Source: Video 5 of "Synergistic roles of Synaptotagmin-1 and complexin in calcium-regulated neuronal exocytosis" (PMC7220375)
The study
The authors use a cell-free system of purified proteins and artificial membranes to test what Synaptotagmin-1 (Syt1) and complexin (Cpx) do in SNARE-driven vesicle fusion. Small vesicles carrying VAMP2 and Syt1 (about 74 and 26 outward-facing copies each) are added to a flat lipid bilayer containing t-SNAREs (Syntaxin1 with SNAP-25), suspended over 5 µm holes in a silicon chip, with 2 µM Cpx in solution.

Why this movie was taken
It is the calcium test. Vesicles are left to interact with the bilayer for 10 min, excess is washed off, and calcium (1 mM free) is added from above. Red is ATTO647N-labelled lipid, put in the vesicle membrane to follow each vesicle's fate; the dye can spread into the bilayer if membranes merge. The white circle marks one hole, i.e. one 5 µm suspended bilayer. Single panel, laser scanning confocal, 37 °C, 7 frames per second (about 150 ms per frame). The file contains many repeated frames; no clock is known, and the moment calcium arrives is not stated.

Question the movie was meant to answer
What, if anything, happens to the vesicles on the bilayer when calcium is added, and with what timing?

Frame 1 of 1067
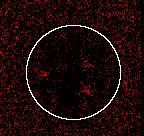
Vesicles carrying VAMP2 and Syt1 appear to be held at the suspended bilayer with their membranes still separate. ATTO647N lipid is concentrated in about three distinct spots, with one or two fainter candidates, and the membrane between them is dark. Had a vesicle just merged, its dye should be spreading into the bilayer and diluting away. This first image is dim and grainy, so the count is provisional, and one frame cannot show whether the vesicles are immobile.

The bilayer stands in for the presynaptic plasma membrane. Work elsewhere shows that VAMP2 zippers with Syntaxin1 and SNAP-25 from the membrane-distal end toward the membranes, releasing energy that drives fusion. Syt1 helps dock vesicles by binding acidic lipids and t-SNAREs, and with Cpx it can restrain the final zippering. Calcium binding to the Syt1 C2 domains drives their loops into the membrane, which is thought to release that restraint.

These vesicles have probably survived the 10 min incubation and wash in such a stalled, partly zippered state, although dye alone cannot distinguish this from simple tethering. The test is whether calcium makes them fuse, and whether they do so together and quickly or at scattered times. Nothing here indicates that calcium has arrived.

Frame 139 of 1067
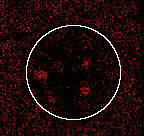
The vesicles stay docked and unfused, and they also stay put, which settles the mobility question left open by the first frame. The same three vesicles keep their positions to within a few tens of nanometres. Three fainter spots, inward of the left-hand vesicle, below it, and just below the lower right one, flicker in single images but recur at fixed sites, so they are probably dimmer docked vesicles. None shows a lasting loss or a halo of ATTO647N lipid entering the bilayer.

Bilayers of this type are fluid, with lipid diffusing at about 2 µm²/s (PMC6349546), so a vesicle on one or two loose tethers should wander across the hole. In closely related work, vesicles with wild-type Syt1 freeze where they attach, while a mutant that weakens Syt1 oligomers lets them roam and fuse without calcium (PMC6349546). Immobility therefore fits a Syt1-dependent clamp better than loose tethering, but does not prove it here. Each image is repeated about four times, so at 7 images per second this stretch lasts roughly 5 s. Either calcium has not reached this membrane or the vesicles have not responded.

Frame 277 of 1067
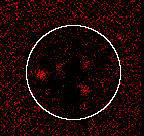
The vesicles remain docked and unfused, with no visible response to calcium yet. All three bright vesicles hold their sites and keep their ATTO647N lipid, and the surrounding bilayer stays dark. The right-hand upper vesicle looks weaker at times, but it recovers in between, so this is flicker rather than dye escaping through a fusion pore.

The three dim vesicles also persist: the one inward of the left-hand vesicle, the one at lower left and the one just below the lower right vesicle are too faint for every single image, but each still stands clear of the background when images are combined. At least six vesicles are therefore held, over roughly 10 s so far.

In related reconstitutions, docked vesicles with VAMP2 alone roam and fuse with a half-time near 1 s (PMC6349546). With Syt1 but no Cpx at similar copy numbers most still move and fuse within about 5 s, whereas with both more than 95% stay immobile (PMC9020821). Stability after the long incubation therefore fits SNAREs held short of full zippering by Syt1 and Cpx together. This movie alone shows the stability but not which protein provides it.

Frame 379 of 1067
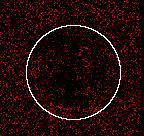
Calcium is added, and most of the docked vesicles give up their concentrated lipid within about 0.3 s, most likely by fusing. The recording's own caption, "0 Ca2+ Addition", marks a single image near the end of this interval. The left-hand vesicle is still bright in that image, dispersed in the next and gone in the one after. The lower right vesicle weakens over the few images before the caption and is lost in the captioned image. The three dim vesicles disappear over the same few images. The upper right vesicle dips and then stays at its site at roughly half its former contrast, so the response is not complete.

In this type of assay calcium reaches docked vesicles one to two images after addition, and most fusion follows within about 300 ms (PMC11685451). The match suggests that calcium-bound Syt1 C2 loops insert into the bilayer and release the stalled SNAREs to finish zippering. The ATTO647N signal of the bilayer itself, steady until now, begins to rise as the spots are lost, strongest toward the rim, as it could if dye is entering the membrane.

The right-hand vesicles already look smeared just before the caption, so disturbance from the addition, a small focus shift, or a caption placed slightly late may contribute. Collective detachment could look similar.

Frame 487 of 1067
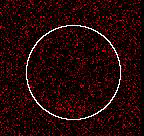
The losses last, and the bilayer itself gains ATTO647N signal. Neither the left-hand vesicle nor the dim ones return. A weak spot recurs near the lower right site for the first few images and then disappears. Meanwhile the interior of the hole, about half as bright as the surrounding chip before calcium, climbs almost to match it, while the chip stays steady. The rise leads near the rim, where the lower edge becomes brighter than the chip, and reaches half its size at the centre roughly 1.5 to 2 s after the calcium mark.

Dye from fused vesicles spreading through a continuous fluid membrane could do this, with more arriving from fusions outside the hole. The three bright vesicles and their dim neighbours probably cannot supply it all: the gain exceeds the signal they lost, unless their crowded dye was quenched. In the companion movies where one vesicle fuses, the interior does not stay brighter, so a changed focus or background after the addition is a serious alternative.

A weak spot persists at the upper right site, too steady in place to be grain. It is probably a vesicle that has not fully responded; a Syt1-bearing vesicle need not fuse every time, and about 90% do in related work (PMC11685451). Its survival argues against bilayer rupture and severe lasting defocus.

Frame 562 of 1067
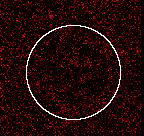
The bilayer does not visibly change: one weak vesicle is still held at the upper right site, and no new one docks. It is hard to see in any single image, but it shows as a slightly brighter patch right of centre in several images and keeps the same place. The left-hand and lower right sites stay empty, as expected if those vesicles fused and the wash left few in solution to replace them.

The ATTO647N signal inside the hole stays near the level of the surrounding chip, with the lower rim still strongest, instead of returning to its dark state before calcium. A lasting gain fits dye now residing in the membrane, although a changed background would also last.

A vesicle fixed in place still needs a surface to hold it, so rupture of the bilayer is unlikely, and a focus shift large enough to hide the others should have hidden this one. Detachment of the others cannot be excluded, but calcium acting through Syt1 on many vesicles at once remains the best reading. Why this one was spared is unknown; it may lack enough Syt1 or correctly paired SNAREs.

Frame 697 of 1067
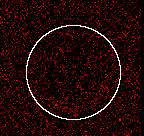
The bilayer does not visibly change: no lost vesicle returns, and the weak vesicle at the upper right site is still held, now nearly 11 s after the calcium mark. It is slightly fainter than before, and single images show it only now and then. It has therefore not responded like the others, despite sharing the same membrane and calcium. The slightly stronger grain near the lower rim is part of a broad band of raised ATTO647N signal there, not a new vesicle, which would be compact and fixed.

This suggests a fast response by most of the docked vesicles with a straggler left over, rather than one complete round. If the others fused, their VAMP2 should now sit in fully zippered complexes with Syntaxin1 and SNAP-25 in the bilayer. In neurons, NSF and SNAP proteins pull such complexes apart for reuse and endocytosis rebuilds vesicles. Neither is listed in this system, so no second round is expected. Detachment of the lost vesicles remains possible.

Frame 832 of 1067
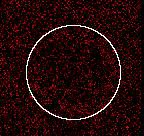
The last weak vesicle, at the upper right site, fades out during this interval, while no vesicle returns to the other sites and no new one binds and stays. It is still detectable early on, then falls to the level of the flicker, about 9 to 10 s after the lower right and left-hand vesicles were lost. Its signal had been weakening beforehand, so bleaching of its dye is at least as likely as late fusion, and no abrupt loss or halo marks its end. Isolated bright grains, such as one toward the left side of the hole in mid-interval, do not persist in place and are flicker.

The interior of the hole keeps an ATTO647N level close to that of the surrounding chip, strongest along the rim and about twice what it was before calcium. If the vesicles' lipid has joined the bilayer, such a diffuse signal is the expected end state. A few vesicles' dye over some 20 µm² would be faint, however, so dye from fusions elsewhere on the membrane or a changed background probably contributes. The raised baseline supports lipid merger without proving it.

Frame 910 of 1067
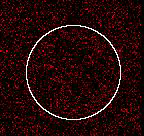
The bilayer does not visibly change: no docked vesicle returns to the original sites, and none newly binds and stays. At most a trace remains at the upper right site, too weak to separate from flicker. A small grain of ATTO647N signal toward the lower right of the hole shows twice at nearly the same place late in the interval. It is gone by the end and no brighter than isolated grains outside the hole, so it is probably chance flicker, though a brief vesicle contact cannot be excluded.

The lack of renewed docking probably means that the wash left few vesicles in solution. Loss of t-SNAREs through bilayer rupture is less likely, because a weak vesicle was held at a fixed site for many seconds after the others disappeared and the interior has kept its raised ATTO647N signal. The quiet period fits irreversible fusion of most of the docked vesicles shortly after calcium, without adding direct evidence for lipid merger.

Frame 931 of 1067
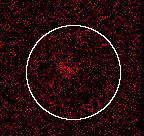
Labelled membrane has probably come back near the bilayer, most likely a leftover vesicle drifting close from solution, some 19 s after the calcium mark. A diffuse patch of ATTO647N signal about 1 µm wide appears left of the hole's centre in the current frame, clearly above the flicker, where nothing distinct was present just before. A much fainter haze showed briefly near the left rim earlier in the interval, but no track connects the two.

The patch is broad and ragged, unlike a compact docked vesicle, which suits a vesicle moving or slightly out of focus. Dye spreading from a fresh fusion could also look like this, and calcium-bound Syt1 could let a new arrival dock and fuse quickly. However, no vesicle was seen to dock there first. The next frames should help: a lasting spot would mean docking, while a vanishing one would fit either drift or fusion.

If it is a vesicle, the wash left at least a few in solution. It does not explain how the original vesicles were lost.

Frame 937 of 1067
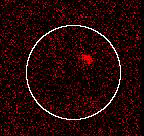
The labelled membrane is probably a mobile vesicle that has moved about 1.3 µm and now sits close to the bilayer, above and right of the hole's centre, about 0.25 µm from where the upper right vesicle had been held. Its ATTO647N signal is brighter and more compact than the earlier ragged patch, while the left-hand site has returned to grain. Dye from a merged vesicle would keep diluting and could not regather elsewhere, so if this is the same object, the earlier patch was not fresh fusion. Two separate vesicles, the first having fused or drifted off, cannot be excluded.

A jump this large within one image is unlike the original docked vesicles, so this one was probably free or only loosely tethered. It could now be docking through Syt1 and SNAREs, but the recent frames repeat one image, so its apparent stillness is not evidence of that. If it stays and then vanishes abruptly, rapid fusion in calcium becomes more plausible. Its compact signal also shows that imaging can still resolve a vesicle near this level, weakening severe lasting defocus.

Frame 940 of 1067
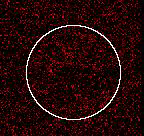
The mobile vesicle has left the imaged plane or fused, and the evidence leans toward departure. Its compact ATTO647N signal was lost within a single step between distinct images, with no fading stage, no halo and no spot at a new site. The loose grain left of its old position is no stronger than the flicker elsewhere.

A free vesicle this small can diffuse about a micrometre in 150 ms, enough to cross the confocal section, and this one had probably just jumped that far. Fusion could be equally quick: with calcium already present, Syt1 would not be expected to hold the SNAREs in a clamped state, so docking and zippering could run together and the dye dilute between scans. However, the vesicle was never seen to dwell at one site across clearly distinct images, so my earlier test for fusion, staying and then vanishing, is not met. This visit therefore says little about calcium's effect on the original docked vesicles, which held fixed sites before disappearing.

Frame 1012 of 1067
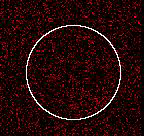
The bilayer does not visibly change: the mobile vesicle does not return, no other vesicle docks, and the original sites stay empty, including the upper right one. Grains of ATTO647N signal inside the hole shift from image to image, so none behaves like a vesicle held by Syt1 and SNAREs. A stronger patch at the lower edge lasts one image and lies within the band along the rim that has been brighter since calcium.

The recent visit therefore looks isolated, which fits a wash that left only a rare vesicle in solution. The absence of a lasting spot is what either departure or rapid fusion of that vesicle would leave, so its fate stays open. For the original vesicles, the prolonged loss still fits calcium-triggered fusion, with VAMP2 now probably locked in fully zippered SNARE complexes in the bilayer. The interior signal also stays raised, as diluted vesicle lipid would, although a changed background could do the same and detachment remains possible.

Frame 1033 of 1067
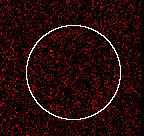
The bilayer does not visibly change: the three original sites stay empty, and no vesicle docks or passes close by. Small paired grains of ATTO647N signal toward the left of the hole appear only in the current frame. They are narrower than the earlier docked vesicles and resemble grains outside the hole, so they are probably flicker. A slightly stronger patch near the lower right rim just beforehand also fails to persist.

Calcium is not described as being removed, so Syt1 on any late arrival would probably meet it at once and could not hold SNAREs in a lasting clamped state. An empty bilayer is therefore expected even if t-SNAREs remain available, and this quiet cannot test whether the membrane is still intact. Calcium-triggered fusion of the original vesicles remains the best reading, resting on their near-simultaneous loss rather than on this baseline.

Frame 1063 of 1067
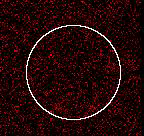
The bilayer does not visibly change: no vesicle docks and stays, and the original sites remain empty. A small grain of ATTO647N signal left of the hole's centre returns close to one of the paired grains in the previous frame. The images between lack it, and similar grains occur outside the hole, so it is more likely flicker than a vesicle held by Syt1 and SNAREs. The stronger grain near the lower rim belongs to a band that has been brighter than the surrounding chip since calcium. It may be dye now in the membrane, gathered or better focused at the edge, but a changed background cannot be excluded.

As the recording nears its end, about 23 s after the calcium mark, the movie shows stable docking followed by lasting loss of most vesicles within about 0.3 s of the mark, and slow fading of one weak remnant. Calcium probably acted through Syt1 to let the stalled SNAREs finish zippering. The lasting rise in bilayer signal is compatible with lipid merger, but no spreading halo around each vesicle was clearly resolved.

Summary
This cell-free system models a presynaptic membrane: VAMP2 on vesicles pairs with Syntaxin1 and SNAP-25 in the bilayer. In other work, Syt1 and Cpx restrain final zippering, and calcium acting through Syt1 relieves that restraint.

For about 12 s before calcium, three clear vesicles and three dimmer ones kept their ATTO647N lipid and held position to within a few tens of nanometres, as expected of clamped, unfused vesicles. The caption "0 Ca2+ Addition" marks one image (frames 365 to about 368). The lower right vesicle was lost by that image, the left-hand one dispersed in the next and was gone by the one after (373), and the dim ones went over the same few images. The upper right vesicle dropped to about half its contrast, persisted at its site, and faded into the flicker by about frame 800. The interior of the hole, dark before calcium, rose within seconds to about the level of the surrounding chip and stayed there. The likely cause is calcium-triggered fusion of most vesicles, with VAMP2 ending in fully zippered SNARE complexes. Around frames 931–937, labelled membrane appeared briefly at two sites, probably one mobile leftover vesicle, and was gone by 940.

Each acquired image is repeated about four times, so durations can be estimated from the 7 images per second.

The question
Largely answered. Vesicles that had been stable at the bilayer lost their concentrated lipid within about 0.3 s of the calcium mark, as a group and for good. Frames 1, 139 and 277 show stable docking, 365 the calcium mark, 365–379 the loss, and 487 to 1063 that it lasted. The exception is the upper right site, where a weak remnant outlived the others by about 10 s; whether it then fused or bleached is open. In related work calcium reaches the vesicles one to two images after addition (PMC11685451), so the true delay may be shorter than one image, which this recording cannot resolve.

Two cautions remain. The lower right vesicle began to weaken a few images before the caption, so the caption may be slightly late or the addition may have disturbed the membrane. Detachment could also remove spots, and there is no calcium-free addition or Syt1-free comparison in this movie. Rupture and severe lasting defocus are unlikely, because a fixed spot survived and a late vesicle was sharply imaged.

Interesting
1. Docked vesicles stayed fixed on a normally fluid membrane (frames 1–349). Syt1 oligomers or several SNARE attachments per vesicle could anchor them. The companion movies with Syt1 but no Cpx, or Cpx but no Syt1, show vesicles that wander before their spots are lost, so both proteins matter. I am confident of the immobility, less so of its cause. Syt1 oligomerization or lipid-binding mutants with Cpx present would separate these.

2. The bilayer interior roughly doubled in ATTO647N signal after calcium while the chip stayed constant, rising at the rim first and at the centre over a few seconds. Dye from fused vesicles, including ones outside the hole, could spread in this way. But the gain exceeds what the visible vesicles lost, and companion movies of single fusions show no lasting rise, so focus or background changes are possible. Confidence in the rise is high, in its cause low. Raw intensities, a second bilayer label and a buffer-only addition would test it.

3. One docked vesicle responded only partly (upper right, 365 to about 800). It may have been two vesicles of which one fused, or one with too little Syt1 or too few SNAREs. Confidence that a spot persisted is good, in its nature low. A content dye, with Syt1 copies counted per vesicle, would tell.

